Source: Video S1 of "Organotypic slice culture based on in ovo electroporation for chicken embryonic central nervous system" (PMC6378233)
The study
The authors combine electroporation of a GFP plasmid with culture of 300 µm brain or spinal cord slices on a membrane insert, mainly in chicken embryos, and test what can be studied in such slices.

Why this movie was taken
It tries out time-lapse imaging of single cells in a living slice. Although the paper is mainly about chicken, the text says this series is from E14.5 mouse cerebral cortex, electroporated with GFP. Green is GFP, which marks transfected cells only; other cells are unlabelled. There is one panel, taken on an inverted confocal microscope (40× long focus lens, 37°C, 5% CO2). One z-stack was taken every 10 min for 16 h (97 frames); the printed clock looks like time of day, from 18:05 to 10:05 the next morning. Scale bar 37 µm. A white arrow marks a cell the authors chose to follow. The medium (with or without serum), the slice orientation and how each stack was made into a frame are not stated for this movie.

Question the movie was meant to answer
Can single GFP-labelled cells be followed over time in a cultured slice, and do they change position or shape?

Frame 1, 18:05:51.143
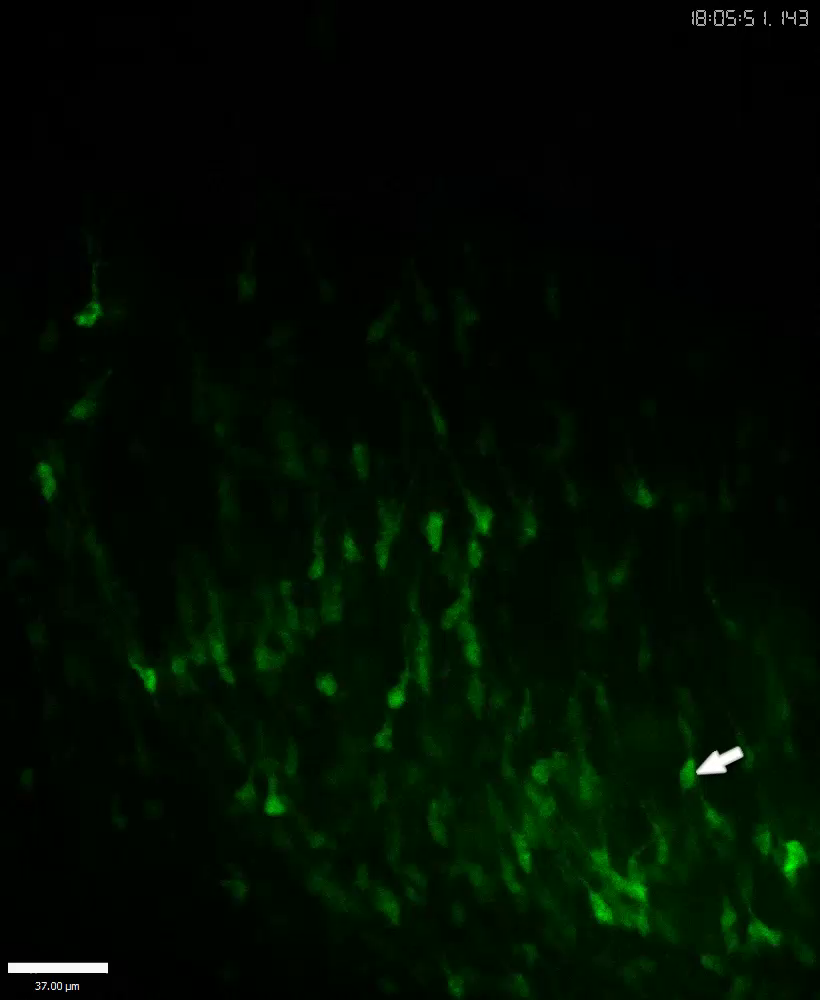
This is a slice of embryonic mouse cortex in the middle of building its neuronal layers. In the cortex at this age, radial glia at the ventricle divide and produce neurons. Many newborn neurons pass through a multipolar stage, then become bipolar and climb radial glial fibres toward the pia. The leading process extends first, then microtubules and actomyosin bring the nucleus forward in steps. In comparable mouse slices, neurons in the intermediate zone averaged about 5–7 µm per hour over many hours (PMC3904877), with pauses included, so such travel should be easy to detect over 16 h. The movie tests whether this machinery still runs in culture and whether one cell can be followed through it.

GFP fills scattered transfected cells, while the radial scaffold and untransfected neighbours stay dark. Many labelled cells already look polarized, with spindle or teardrop somata about 10 µm long and thin processes mostly pointing toward the sparsely labelled side. That side is probably pial and the crowded side closer to the germinal zones, though the orientation is not given. Some crowded cells look rounder or irregular, possibly multipolar, but overlap obscures their outlines. The arrowed cell has a compact oval soma at the edge of this crowd, with a faint process apparently extending toward the sparse side. Its shape suggests a migrating neuron, but one frame cannot show movement, and shape alone does not exclude a progenitor.

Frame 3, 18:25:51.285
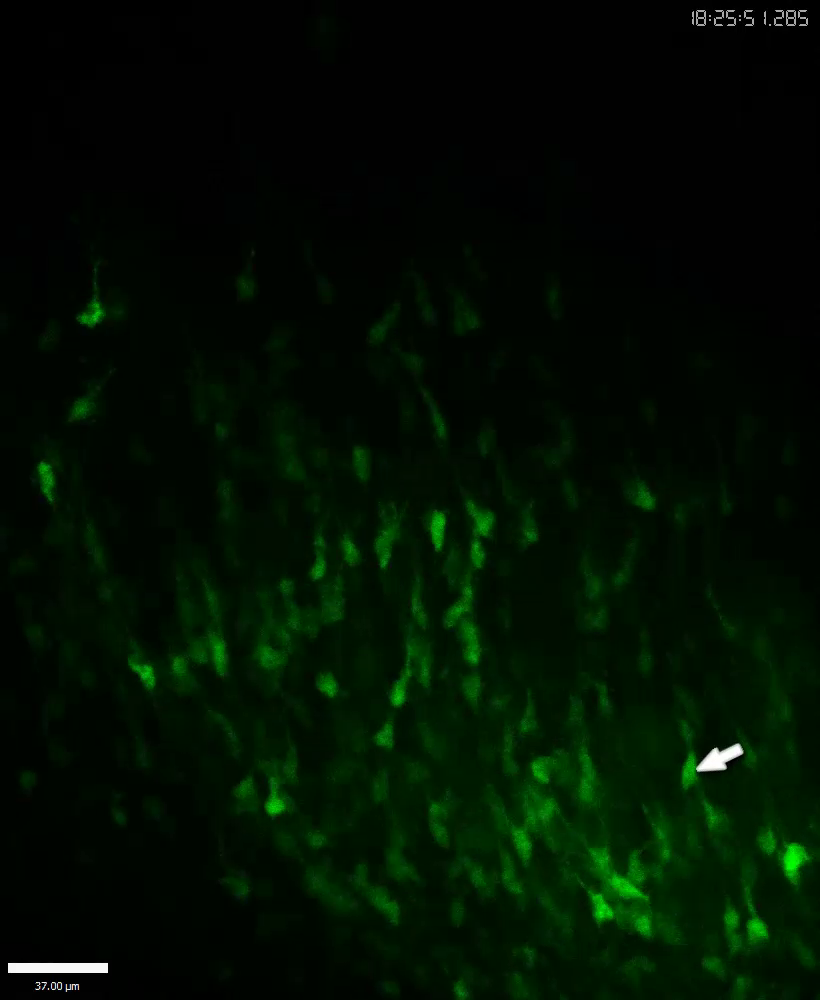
The arrowed cell is reshaping before it has clearly travelled. Its compact oval soma becomes more tapered over both intervals, drawing out toward the sparse, probably pial side, where it now runs more smoothly into its process. The cell body moves forward by only about 1 µm, too little to count as a nuclear step. In migrating cortical neurons, the cytoplasm in front of the nucleus often changes shape first, as the centrosome advances and microtubules and dynein then pull the nucleus forward. This cell may be preparing such a step, but GFP shows neither centrosome nor nucleus, and a slight focus change could also sharpen the taper.

Near the crowded edge, another cell changes from a spread, irregular base to a tidier teardrop with a clearer process. Most other somata hold their places. At 10 µm per hour, 20 min allows only about 3 µm, so this does not mean that migration has stalled.

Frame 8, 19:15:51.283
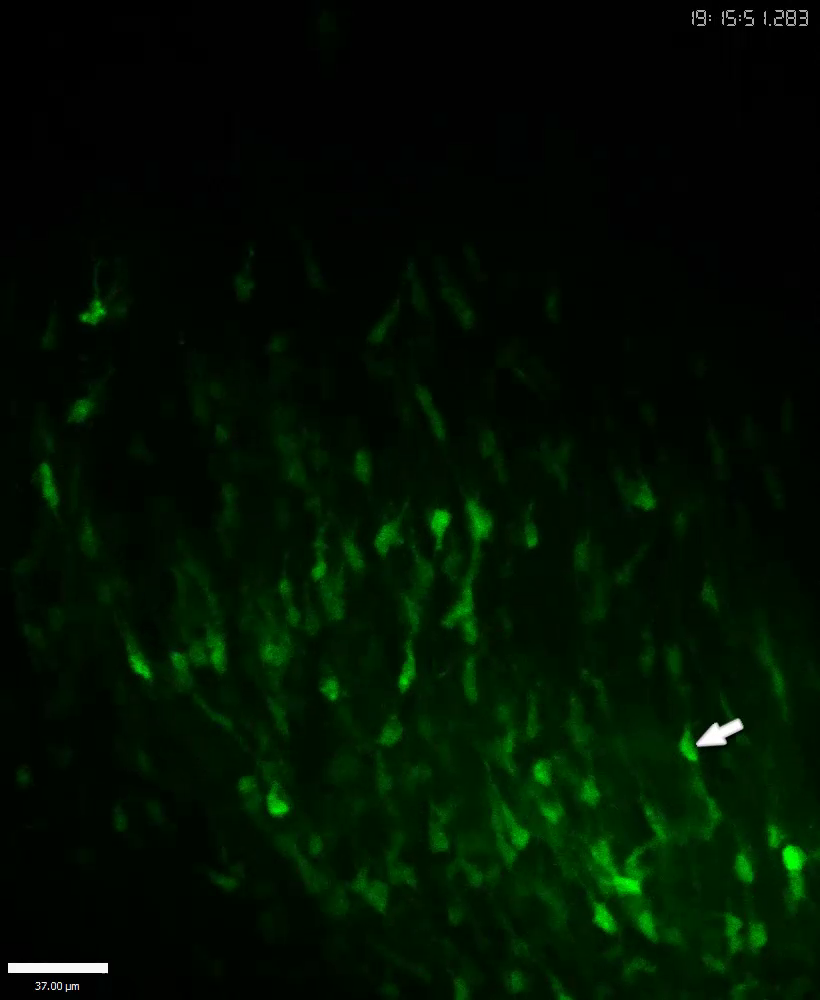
The arrowed neuron has now moved its cell body forward, supporting the earlier idea that its taper preceded a step. The soma advances about 9 µm toward the probable pial side in 50 min, while steady neighbours rule out slice drift. That is near 11 µm per hour, within reported radial migration speeds. The advance is uneven, with little progress around 18:45–18:55 and faster movement afterward, as expected if motors pull the nucleus forward intermittently into the leading process, though GFP shows only the soma. The soma keeps its teardrop shape. A thin strand behind it could be its trailing process or the leading process of the labelled cell below.

Other cells behave differently. One bipolar cell deeper in the middle of the field appears to advance several micrometres, while a nearby elongated soma rounds up, leaving a tail pointing backward. Cells nearest the sparse side hardly move, perhaps because they are pausing or settling. Migration therefore continues in this slice, but cell by cell.

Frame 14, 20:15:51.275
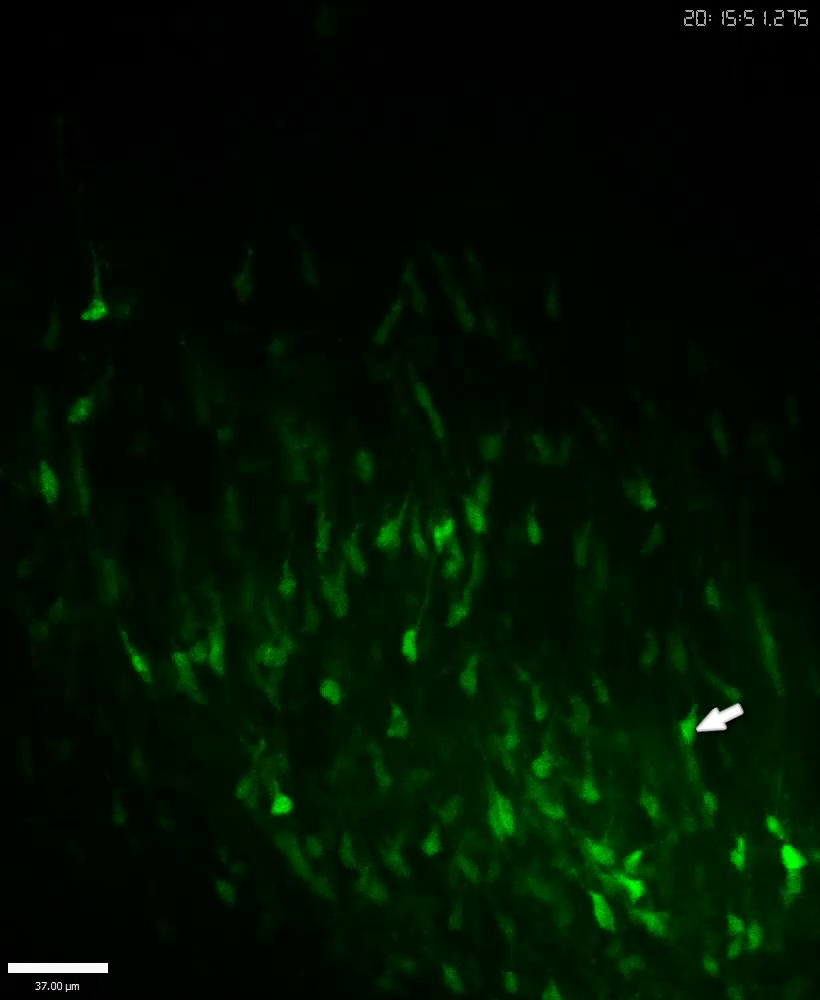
The arrowed neuron keeps climbing, but more slowly: its soma advances about 6–7 µm toward the probable pial side over the hour, in small increments with no single large jump. It stays narrow behind a short leading taper. Behind it, the curved link into the crowd thins out, leaving a small labelled soma near the strand's lower end. That favours the strand belonging at least partly to this follower, though a trailing process is still possible.

Deeper in the middle of the field, a lumpy, elongated cell becomes a compact teardrop with a long, slender leading process while its soma advances roughly 8–10 µm. It is probably concentrating its cytoplasm around an advancing nucleus and consolidating one leading process. The rounded cell nearby loses its backward tail without advancing.

Near the sparse side, one almost stationary cell straightens its hooked process and gives it a fine, tufted tip. A blurrier strand that lay beside it at 19:15 fades, but that strand ran to a faint neighbour and was probably not its own branch. By 20:15 a very faint thread also appears several tens of micrometres beyond the tip, perhaps the distal part of the same process. The cell is still exploring or remodelling, so a stationary soma does not mean an inactive neuron.

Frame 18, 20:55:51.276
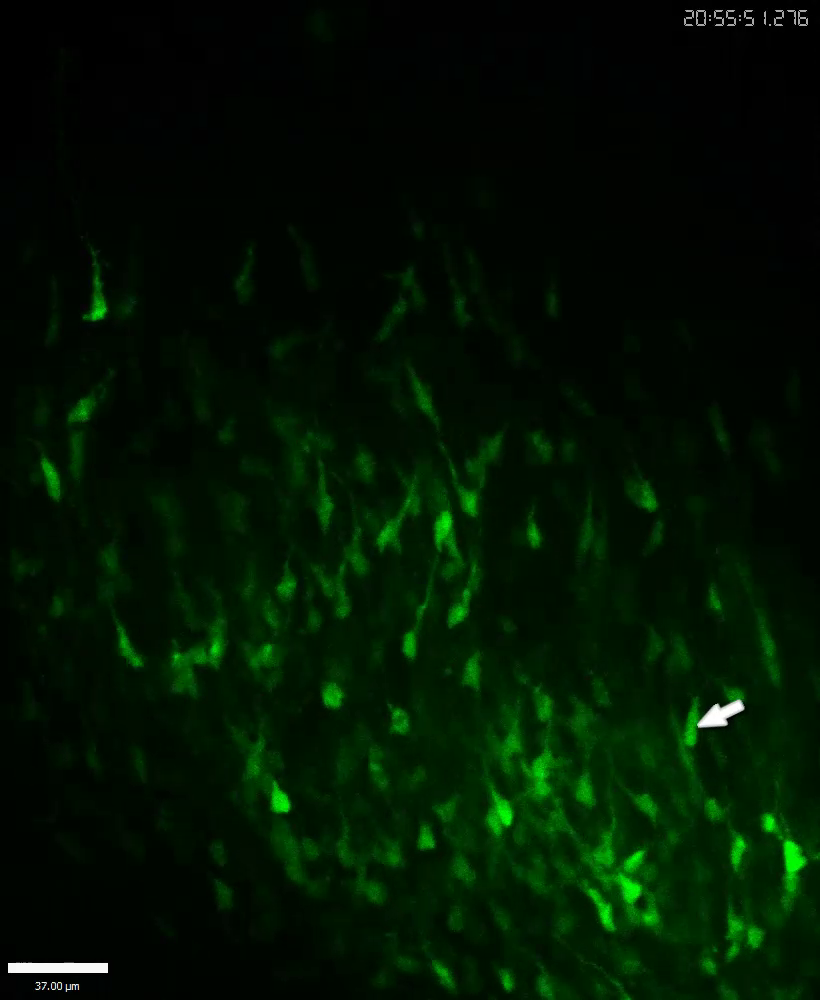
The arrowed neuron has largely paused and is stretching again: over 40 min its tapered front advances about 3 µm while the rear of its soma barely moves, turning a compact teardrop into a slender spindle. This repeats the taper that came before its earlier advance, so the front is probably being rebuilt before another nuclear step. The strand behind it persists, still of uncertain ownership.

Deeper in the middle of the field, the teardrop cell also holds its soma in place while its leading process thickens partway along. Cytoplasm may be moving forward there, as in the swelling that often precedes nuclear movement in migrating neurons, though GFP cannot identify the organelles. Near the sparse side, the nearly stationary cell changes from a squat base to a tall wedge, below a very faint thread reaching tens of micrometres farther toward the probable pia. Fine processes sharpen across the field together, so some of this apparent outgrowth could be a focus change.

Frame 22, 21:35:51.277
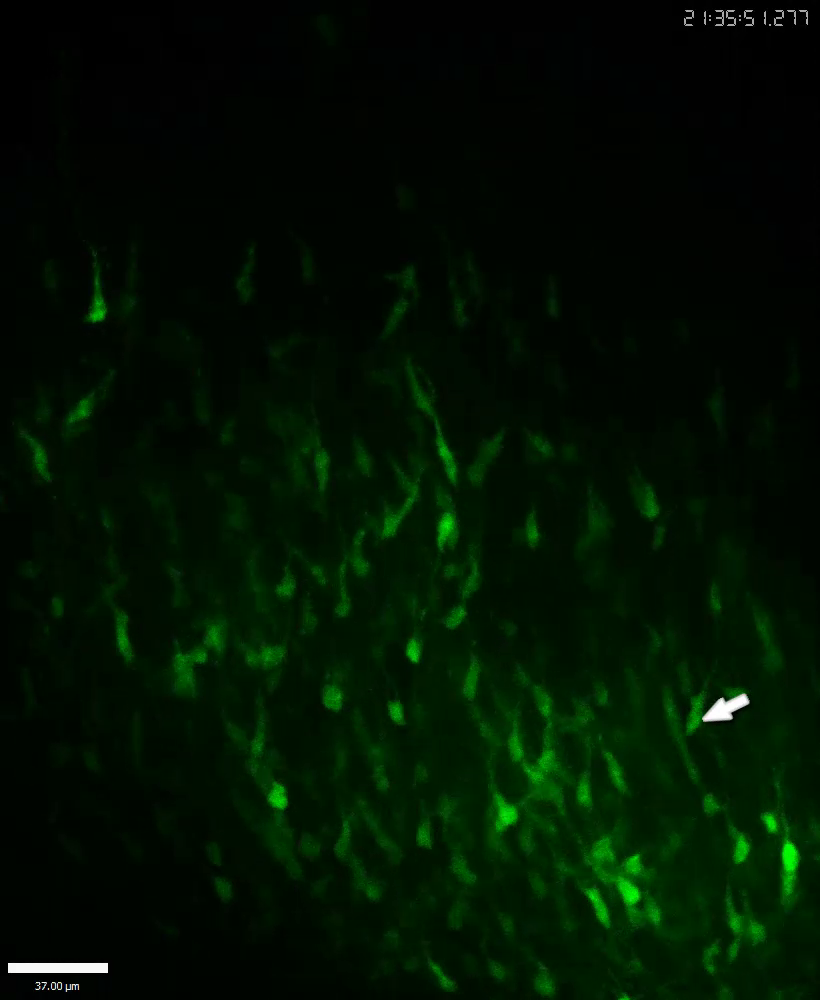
A neuron in the crowd now makes the clearest nuclear step so far. Its soma waits at the base of a long leading process until about 21:15, then becomes a spindle and moves roughly 15 µm up that process by 21:35. A burst this fast, with the process already in place, fits nucleokinesis, probably dynein pulling the nucleus forward while actomyosin squeezes from behind, though GFP shows only the cell body. Higher up, another neuron slides its soma a similar distance along its own process, becoming slender.

The arrowed neuron moves again after its stretch, by a modest 4–5 µm, as its rear catches up and a fine process becomes visible ahead. The strand now appears to run past it from the follower below, so it is probably the follower's leading process rather than the arrowed cell's tail.

The deeper teardrop cell does not step: the thickening in its process fades and its soma stays put. So that swelling did not predict movement here, although lost focus could have hidden it.

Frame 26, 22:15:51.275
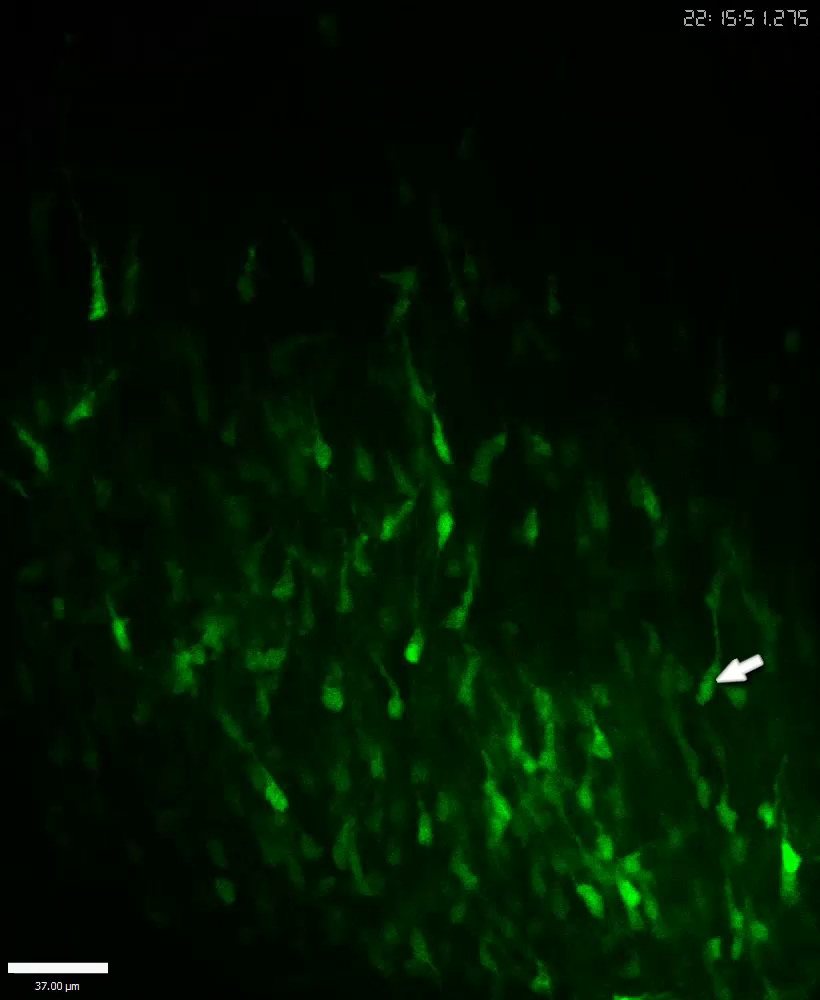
Several neurons are now translocating, each at its own moment. The arrowed neuron makes its fastest sustained advance so far: its soma travels about 11 µm toward the probable pial side in 40 min, near 17 µm per hour. Front and rear advance by similar distances, so the spindle thickens somewhat without a clear loss of length. The back therefore keeps pace with the front, whereas in the previous pause only the front extended. Coordinated traction ahead and contraction behind would explain this, though neither is labelled, and progress in every interval argues against one nuclear jump. Its leading process is now a clear thread reaching a pale swelling about 30 µm ahead, either part of the process or a separate cell it overlaps.

The follower slides about 5 µm into the strand, strengthening the view that the strand is its own leading process. The next cell below elongates until 22:05, then moves about 10 µm in ten minutes, as expected for nucleokinesis. By contrast, a spindle in the crowd advances about 10 µm by 21:55, then stops and broadens. The deep teardrop remains paused.

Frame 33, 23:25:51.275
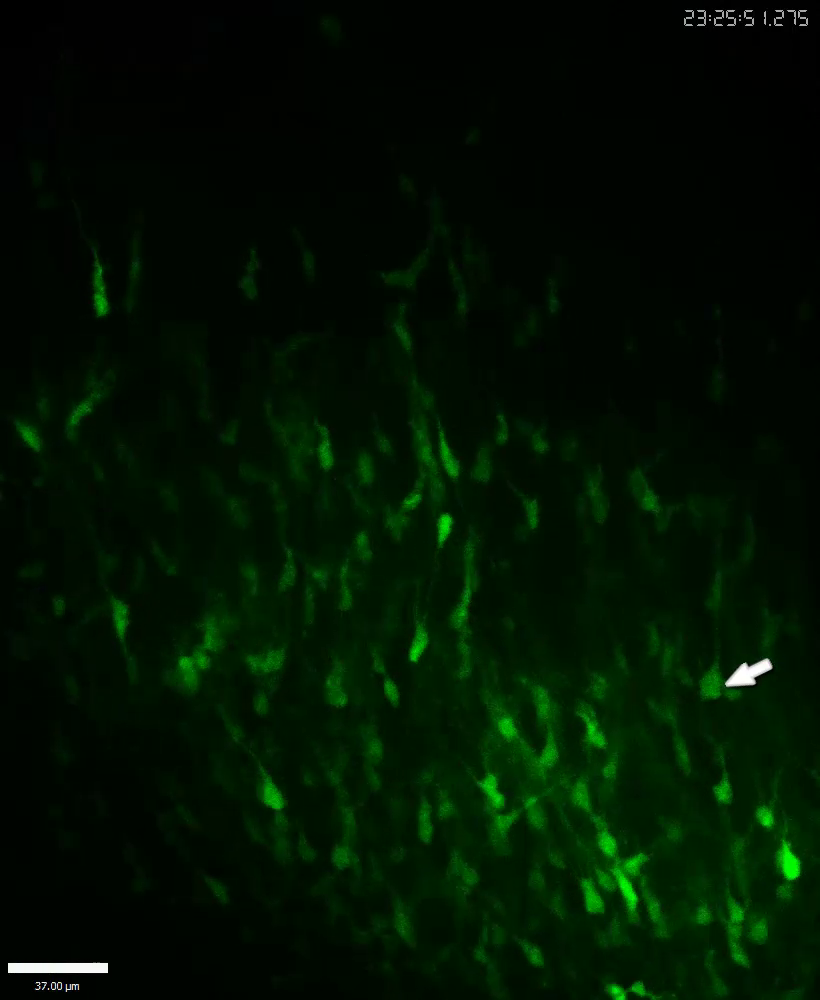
The arrowed neuron stops climbing and relaxes out of its migratory shape. Its soma gains only 2–3 µm in 70 min, and from about 22:45 it broadens from a narrow oval into a squat, blunt-backed body. In its earlier pause it stretched, so pausing has no single shape here. The thin leading process persists, so it has probably kept its polarity while the pull on its soma has eased. Rounding before division is possible, but no division is seen, and overlap with a faint neighbour could add width.

The follower now makes its own step. Its process thickens near the soma by 22:35, it becomes a spindle by 22:45, and by 23:05 its body lies roughly 12–15 µm along the strand. This strongly supports the strand being its leading process, and here swelling did precede translocation. Its route bends away from the arrowed cell. The next cell below advances about 8 µm, then pauses.

In the crowd, one cell's leading tip splits into short branches, probably sampling alternative paths.

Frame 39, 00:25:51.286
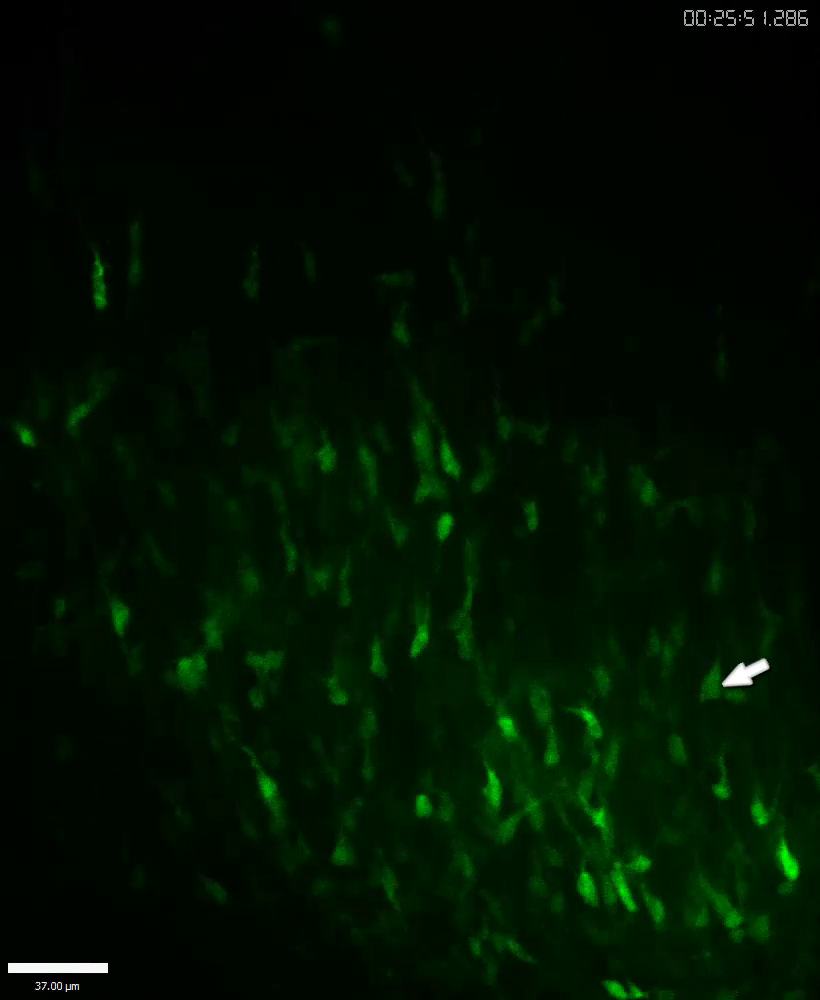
The arrowed neuron stays paused but begins to repolarize. Its soma gains no clear distance; it is rounded around 23:55, then draws into a wedge pointing toward the probable pia by 00:15–00:25. No division is seen. This return of a taper fits rebuilding of the front before another step. Its long process has faded, but fine processes dim across the field, so focus or bleaching could explain that. The swelling ahead moves about 5 µm farther on while this soma stands still, so it is more likely a separate cell.

The follower, after its step, shortens from a spindle to an oval without advancing, as if rear contraction has finished.

Elsewhere migration continues. In the crowd, one soma squeezes about 8 µm forward and becomes slender and bent, while a mid-field neuron advances roughly 10 µm into the path of its leading process. Near the sparse side, a curved, elongated profile gives way by 00:05 to a straight spindle farther along, probably one neuron translocating, though it dims in between.

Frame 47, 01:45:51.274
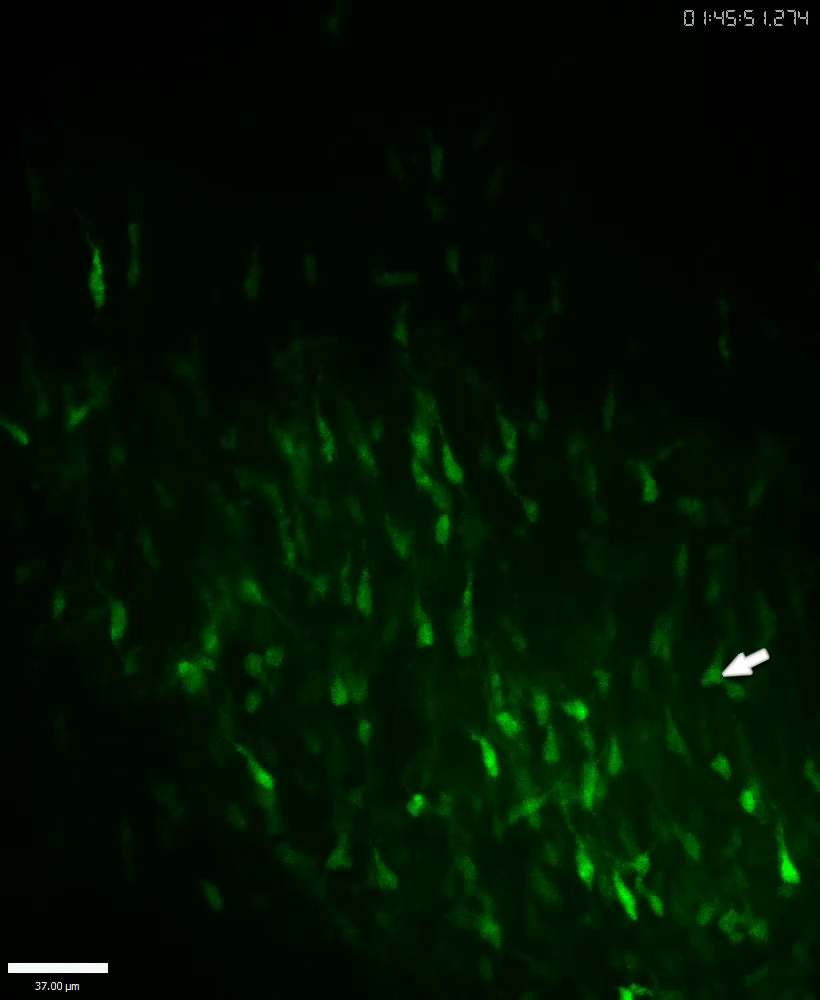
The arrowed neuron follows its new taper with only a partial step: its back comes forward but its front does not. From about 00:25 to 01:05 the rear of the soma draws up 5–6 µm while the front edge barely moves. By 00:55 the wedge has compacted into a squat triangle with a short point toward the probable pia, and the soma's middle gains only about 3 µm in 80 min. This looks like rear contraction without much forward traction, probably actomyosin closing up the back, though part of the soma leaving focus could also shrink its outline. It has kept its polarity, but the taper was not followed by net travel of a cell length.

The oval neuron below, probably the follower, grows a tapered leading process by 01:35–01:45, perhaps starting another cycle. Its neighbour slides into its own leading process by about 01:05, then becomes compact.

In the crowd, a bunched soma stretches into a spindle after 01:05 and advances roughly 10 µm by 01:45, consistent with nucleokinesis. Deep on the other side of the field, a soma advances about 6–7 µm while its process tip barely moves. The process may therefore be anchored as the nucleus is brought forward, though adhesion sites are unlabelled.

